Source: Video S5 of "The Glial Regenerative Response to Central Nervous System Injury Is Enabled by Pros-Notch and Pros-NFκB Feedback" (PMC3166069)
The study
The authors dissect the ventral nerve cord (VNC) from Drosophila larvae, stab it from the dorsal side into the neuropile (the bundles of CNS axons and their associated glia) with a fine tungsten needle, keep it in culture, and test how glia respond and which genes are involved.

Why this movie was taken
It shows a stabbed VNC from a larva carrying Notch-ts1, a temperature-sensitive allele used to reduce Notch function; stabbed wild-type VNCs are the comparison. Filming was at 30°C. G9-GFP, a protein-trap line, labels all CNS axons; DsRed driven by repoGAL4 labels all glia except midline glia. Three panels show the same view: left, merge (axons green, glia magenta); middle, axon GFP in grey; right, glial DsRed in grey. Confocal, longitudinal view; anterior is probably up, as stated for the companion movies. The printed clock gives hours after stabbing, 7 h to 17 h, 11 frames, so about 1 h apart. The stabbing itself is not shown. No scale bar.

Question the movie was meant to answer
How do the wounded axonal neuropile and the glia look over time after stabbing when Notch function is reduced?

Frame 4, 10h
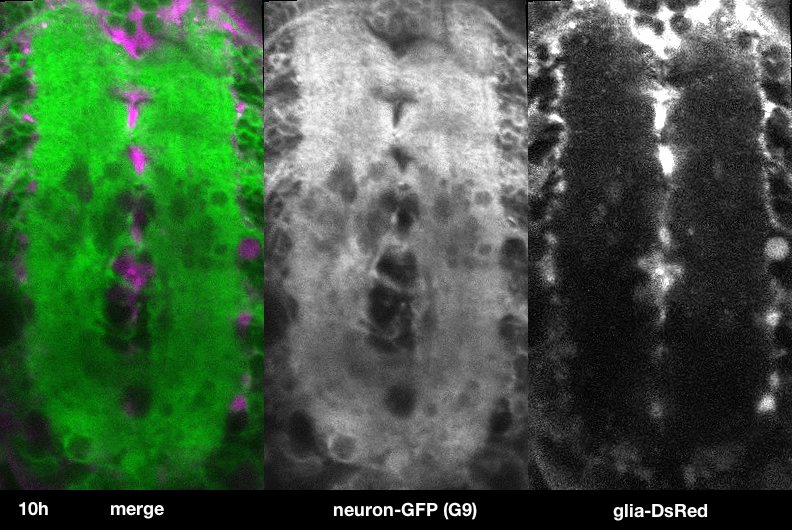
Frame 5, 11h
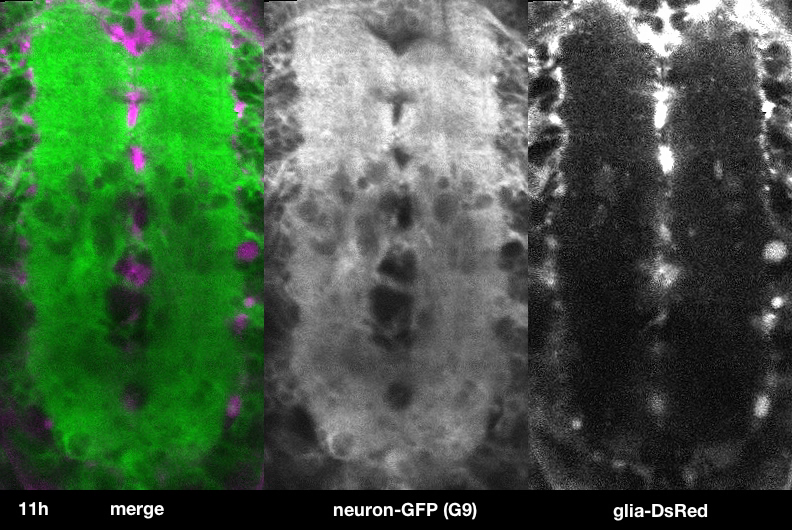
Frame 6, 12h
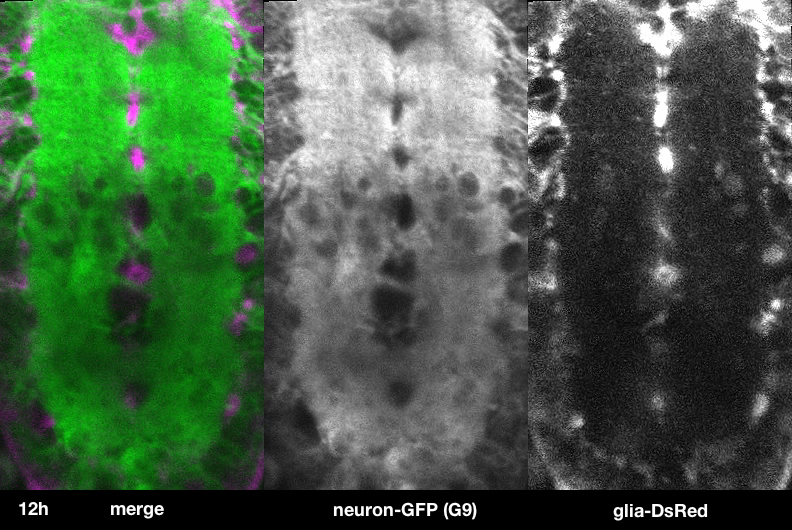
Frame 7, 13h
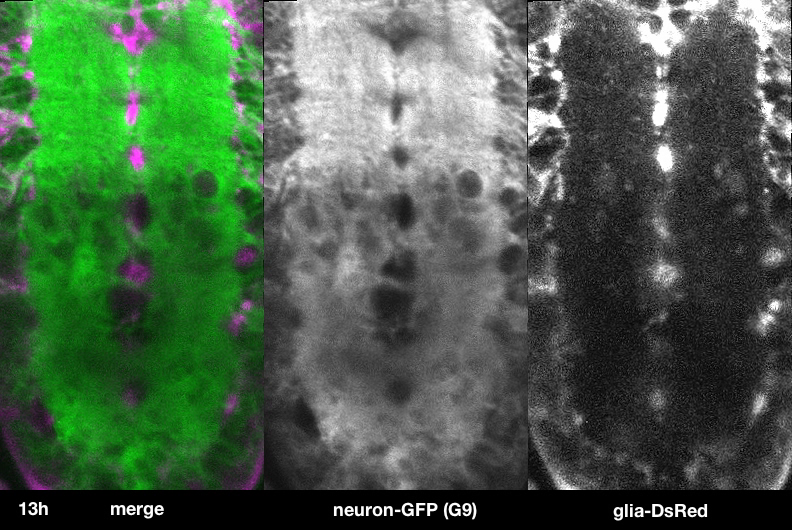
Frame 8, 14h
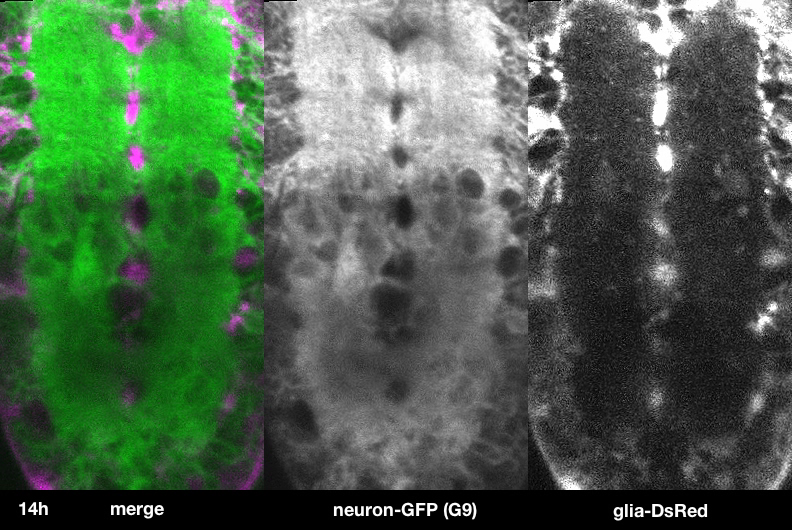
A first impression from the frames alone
Vacuoles stop at, and line up along, a transverse front shared by both halves, where axonal GFP also steps down. Seen: from about 10 h the rounded axon-poor compartments reach the level just behind the second gap in both halves and then advance no further for hours. By 13-17 h the most anterior ones form a rough transverse row. G9-GFP is bright ahead of this level and dimmer behind it. A radial spread of damage from a midline stab should give a curved front, not a nearly straight one crossing both halves. Inference: the front may mark a neuromere boundary, a change in glial domains, or the edge of a hypoxic or energy-depleted zone that swells. The notes report the limit, but its alignment with the GFP step and the row arrangement suggest one compartment-like cause. A wild-type companion is noted to have a similar limit, so Notch is probably not needed for it.

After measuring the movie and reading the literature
Nerve-cord holes stop near a dim-bright border
In one stabbed fly nerve cord, holes stopped advancing toward the front end by about 9 hours and stayed near a border where the axon label drops about 1.6- to 2-fold, but the border itself crept forward slightly and neither a straight shape nor a segment or glial boundary was shown.

What could not be tested comes first: there is no unstabbed time-lapse, no z-stack, no segment marker and no single-glia label, and two tests went against the first reading. The row of holes was not tighter than chance in any of 11 frames (low power), and the axon-label edge fits a shallow arc round the wound as well as a straight line.

What is seen, in one cord: the holes do stop. On the left the leading hole sits at y 170-177 from 7 to 17 h. On the right the front jumps about 35 px between 8 and 9 h, reaches 168-173, and lies at 181-182 from 13 h. So both halves have a similar limit from about 9 h, but did not reach it together. Frames are registered to within 0.2 px.

The axon label steps down near that level in both halves in all frames, 1.6-1.7-fold at 7 h and about 2-fold on the right later, mainly because the tissue behind dims. The edge is not fixed: it creeps forward about 25 px on the right and 12 px on the left by 16 h, mostly before 12 h. On the right the dimming may precede the large lateral hole, but a hole near the midline is only 13 px behind the edge, so precedence is suggestive in one half. Cortex outside the neuropile also dims near this level, so depth or scattering probably contributes.

Other cords show a loose version by eye: dim zones with holes near the edges in S1, S2 and S6 (3 of 4), not in S7. In S1 some holes lie in bright tissue beyond the posterior edge. In S6 the right half has a clear edge in the interface-glia label at y 219-229 in 9 of 9 frames with the axon edge close by, but the axon fits are broad, the left-half fits are poor, some holes seem to lie ahead of the glial edge, and tilt is not excluded. In the target no matching glial step was found in either half.

The source paper already marks this edge: asterisks in Figure 10C sit on it, defined as the boundary of lesion plus vacuoles, and Figure 10G plots the plateau. Tiling of larval astrocytes is known but nothing here links it to the limit.

Verdict: a real wound margin with an axon-label step, ordinary and already marked in the paper. Straightness, compartment identity and cause are unproven. Varying the stab level with full volumes, single-glia labels and unstabbed cords would decide.

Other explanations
1. Glial-territory limit (about 20%). FOR: 1 of 4 halves-with-clear-edges comes close: S6 right, DsRed edge y 219-229 in 9 of 9 frames (2.1-2.8-fold), GFP edge 224-245 in 7 of 9 frames; S2 left DsRed edge 164-190 in 11 of 12 frames, near the front; larval astrocytes tile, six per hemineuromere. AGAINST: no matching DsRed step in the target, 0 of 2 halves (most fits hit the width limit); S6 right GFP fits are broad (91-175 px); S6 left fits are poor (DsRed step no better than a straight line in about half the frames; GFP scattered 293-344); S2 GFP fits mostly 100-175 px wide and unstable on the right (98-282); by eye some dark ovals in S6 right late frames lie ahead of the DsRed edge. Both channels dimming together can be optical.
2. Tilt, depth or focus step (about 20% as main cause, likelier as contributor). FOR: cortex dims at the same level; panels are projections of several slices; cords lay dorsal side down; S6 looks unequal in plane between halves, so its left-right difference does not exclude tilt. AGAINST: right-side growth by posterior dimming while nearby anterior is nearly stable; vacuoles still resolved behind the step.
3. Neuromere boundary (about 5-10%). Read by eye only: phase relative to midline gaps looked inconsistent among movies. No segment marker.
4. Scan or bleach band (<5%): edge is 20-40 px wide in most frames and creeps.
5. Hypoxic or energy-depleted zone: not testable here.

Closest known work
Nearest: PMC3166069 (source, opened): same cord, same edge marked, expansion and plateau plotted; left over as new are only the two-half timing, the GFP step and its slow creep. PMC5004445 (opened, passages): crush injury in living larvae carrying G9-GFP; lesion expands by 24 h then shrinks; holes form and are filled by glia; no sharp limit in passages read. PMC8891220 (opened, passages): review of glial tiling, larval astrocyte territories; no injury-front claim in passages read. PMC8987577, PMC11888597, PMC5565368: not opened, search openings only.

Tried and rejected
Straight against radial edge: not separable. Row against random placement: 0 of 11 frames significant, low power. Drift: excluded in registered frames. Saturation: minor. DsRed step in the target: none matching in 2 of 2 halves, although the same fit finds the visible S6 right edge in 9 of 9 frames. Automated edges in S1 and S2: spread mostly 7-22 px, unusable for straightness. Segment phase: by eye only, inconclusive. S6 vacuole limits: by eye, not segmented.

